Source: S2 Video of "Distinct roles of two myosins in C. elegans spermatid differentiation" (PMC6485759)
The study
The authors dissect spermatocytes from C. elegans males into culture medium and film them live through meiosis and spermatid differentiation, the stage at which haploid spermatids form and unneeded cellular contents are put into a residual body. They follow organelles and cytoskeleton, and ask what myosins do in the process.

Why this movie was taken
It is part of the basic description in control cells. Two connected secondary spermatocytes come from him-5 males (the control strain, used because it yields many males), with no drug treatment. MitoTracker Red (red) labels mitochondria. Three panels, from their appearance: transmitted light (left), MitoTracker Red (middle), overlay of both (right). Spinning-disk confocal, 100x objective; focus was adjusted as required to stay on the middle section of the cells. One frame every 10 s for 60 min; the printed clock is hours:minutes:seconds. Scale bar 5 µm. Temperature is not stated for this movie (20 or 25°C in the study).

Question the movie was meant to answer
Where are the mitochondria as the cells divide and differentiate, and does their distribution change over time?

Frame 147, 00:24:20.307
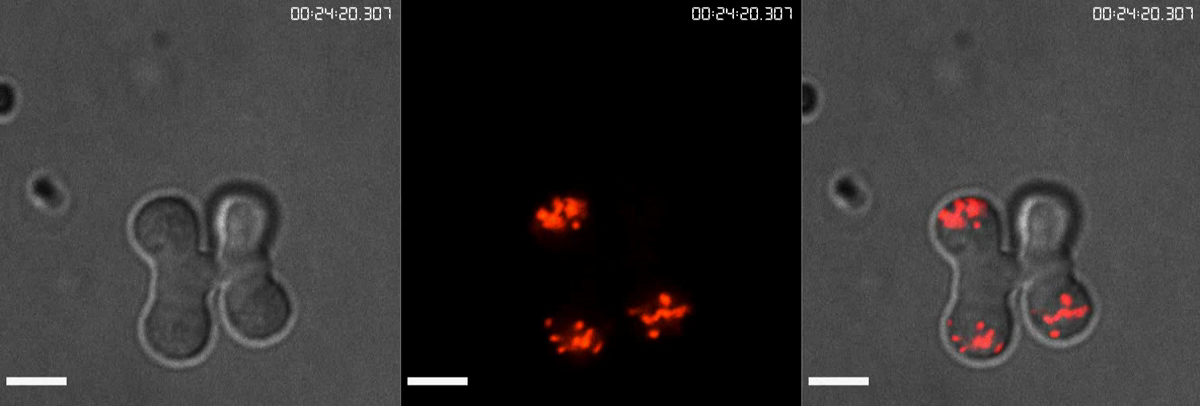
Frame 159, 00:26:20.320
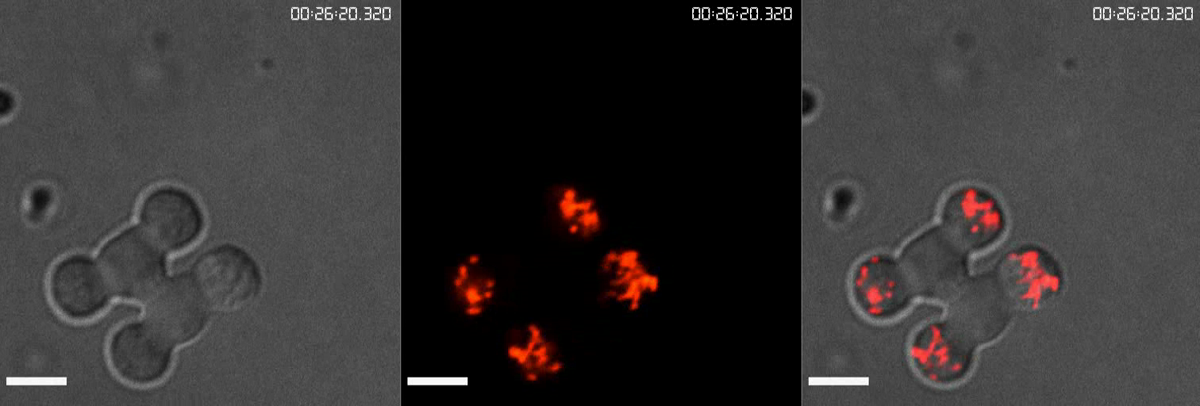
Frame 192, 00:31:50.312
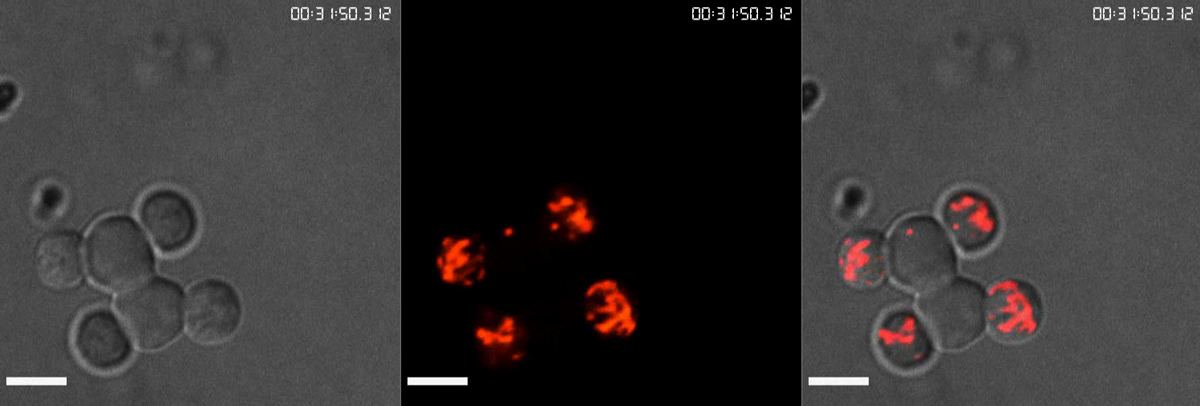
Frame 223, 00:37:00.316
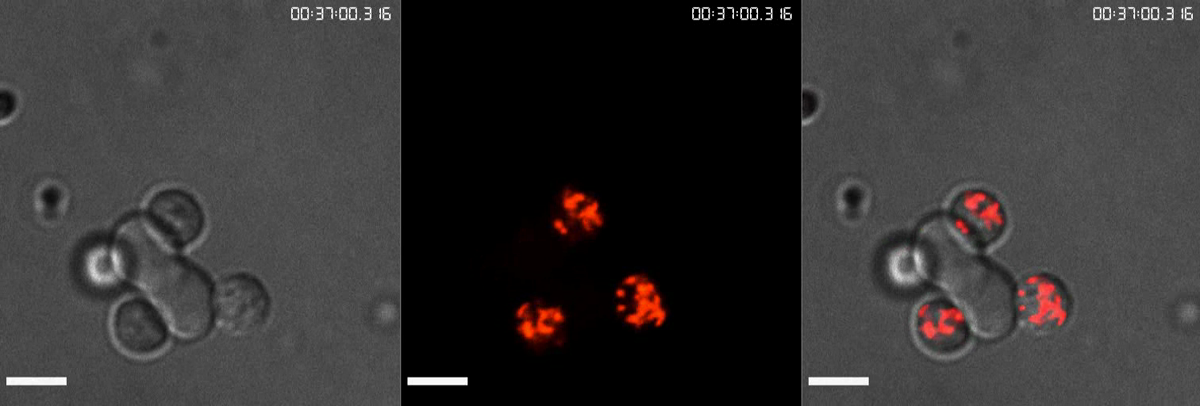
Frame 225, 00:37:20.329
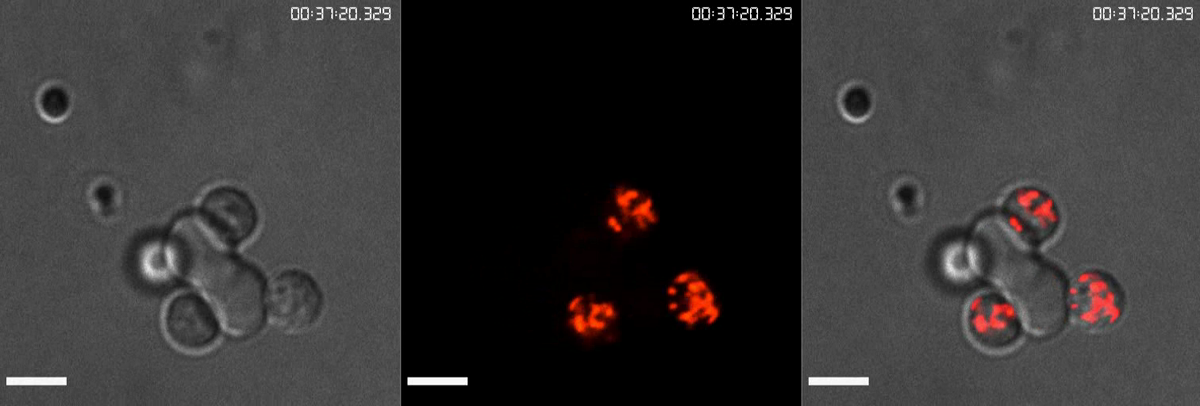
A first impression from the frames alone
Mitochondria change from constant remodelling to a nearly frozen arrangement once spermatids form. Seen: before and during meiosis II, mitochondrial tubules hook, loop, branch and rearrange within one to a few minutes. From about 26 min, one spermatid keeps recognizable clumps and a separate dot to 34 min. After a small change near 36-37 min, it keeps almost the same pattern to 60 min. Its neighbour from the other cell keeps a curved C-shaped mitochondrion from about 37 min to the end, with only slow bending or turning. Sheer lack of space is one explanation, but the cells also discard actin and tubulin at this stage (established). Inference: loss of tracks and motors, or tethering around the chromatin, immobilizes the organelles, and this arrest could itself be the retention mechanism that keeps sorted mitochondria from returning. The notes record stable patterns but do not pose a timed motility arrest.

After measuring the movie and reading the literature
Mitochondria hold still in two sperm cells
In one worm preparation, mitochondria in two of four newly forming sperm cells rearranged less than in the two parent cells, but the other two sperm cells tipped out of focus and looked as changeable as the parents, so a general arrest is not shown.

What is missing comes first: no z-stacks, no second wild-type cell group, no drug or mutant test of motility. The claim of a timed, general arrest therefore cannot be established, and 2 of 4 spermatids count against it as measured.

Nematode spermatids keep their mitochondria and discard ribosomes, actin and tubulin into a residual body. In two of four spermatids in this preparation the mitochondrial pattern is persistent. After removing in-plane shift and rotation, the upper one correlates 0.97 with itself after five minutes and 0.89 after twenty; the lower one 0.85 after five minutes, with the same pieces slowly turning or bending. Both spermatocytes reach the unrelated-cell level, about 0.45, by five minutes. Over one minute, blobs move 0.24-0.37 µm in spermatocytes and 0-0.17 µm in these two. Equal windows and a texture-size control leave a difference.

The other two spermatids, bottom/left and right, decorrelate as fast as spermatocytes. They visibly tip through focus. Late in the movie the left one is steadier at one minute (0.91) but not at five (0.63). Refocusing alone gives 0.53-0.63 and accounts for most of the change at 36-37 minutes. Spermatocytes also tumble, and one quiet stretch reaches 0.88. The tilt proxy explains little of their loss, but in one spermatocyte fluorescence change tracks it (-0.78). Geometry thus adds an unknown share.

Timing: in the upper lineage persistence rises gradually from late anaphase (0.73 to 0.90 by frames 124-136, then 0.99), not as a switch at 26 minutes. This is 1 of 4 lineages; the bottom one goes against it. At the comparable stage, microtubules are still growing in other cells, which speaks weakly against track loss as trigger. In the myosin II mutant movie, mitochondria in the residual body persist about as well as in 2 of 3 spermatids. Crowding, stiffening, tethering, photodamage and any retention role are untested. Fission and fusion are reported active in isolated spermatids, so 'less rearrangement' is safer than 'frozen'.

The source paper publishes sorting, retention, and its late failure in myosin VI mutants whose spermatids keep actin and tubulin. Its Fig 1D, Fig 7 and the passages read contain no motility measurement. Eight searches found no timed arrest in nematode spermatids. What is left as new is a small one: persistence in two cells.

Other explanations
1) Only imaging/geometry (about 25%). For: one refocus gives NCC 0.53-0.63; 2 of 4 spermatids visibly tip and decorrelate like spermatocytes; quiet spermatocyte stretch reaches 0.88. Against: upper lineage reaches 0.94 by frames 136-148 while the cluster still moves.
2) Loss of tubulin/actin tracks (about 8%). For: both leave for the residual body. Against, weakly: in the upper lineage the rise begins in late anaphase, when S1D/E show microtubules still growing at the comparable stage (other cells); in the S11 mutant, residual-body mitochondria persist about as well as those of 2 of 3 spermatids; one mitochondrial dot at the wild-type residual body moved about 1 µm in 12.5 min (n=1).
3) Tethering to chromatin/centrosome (about 5%): not testable, no DNA label.
4) Dye or light damage (about 2%): upper spermatid signal falls about 30% from frame 235 to 355; no dose control.
Arrest as retention mechanism: untested.

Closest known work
Nearest opened: PMC6485759 (source; passages and Figs 1, 3, 7, S1, S3 opened): same movie; sorting and retention published. Left as new: only the measured persistence in 2 of 4 spermatids. PMC9713428 (passages opened; Auanema rhodensis): mitochondria partition to the sperm side; fixed cells, no motility. PMC7032928 (passages opened): fission/fusion machinery present and active in C. elegans spermatids; morphology rather than movement; argues against a literal freeze. PMC10136096 (searched for 'mitochondri' only): no motility statement in the passage returned. PMC5511145 (abstract only, not opened): Drosophila blastoderm mitochondria laterally immobile, so staying with one syncytial cell; same general idea, other system. Eight searches of open titles/abstracts found no timed arrest in nematode spermatids.

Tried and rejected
Sharp arrest at 26 min: not supported; gradual in the one lineage that could be followed. Change at 36-37 min as biology: mainly refocus. All spermatids frozen: not shown, 2 of 4. Early onset as a general rule: bottom lineage goes against it. Structure size as artefact: tested, does not explain it. Matching the tipping spermatids for tilt left one quiet pair each, so no test. First residual-body dot track jumped between objects and was dropped, repeated for frames 286-361.

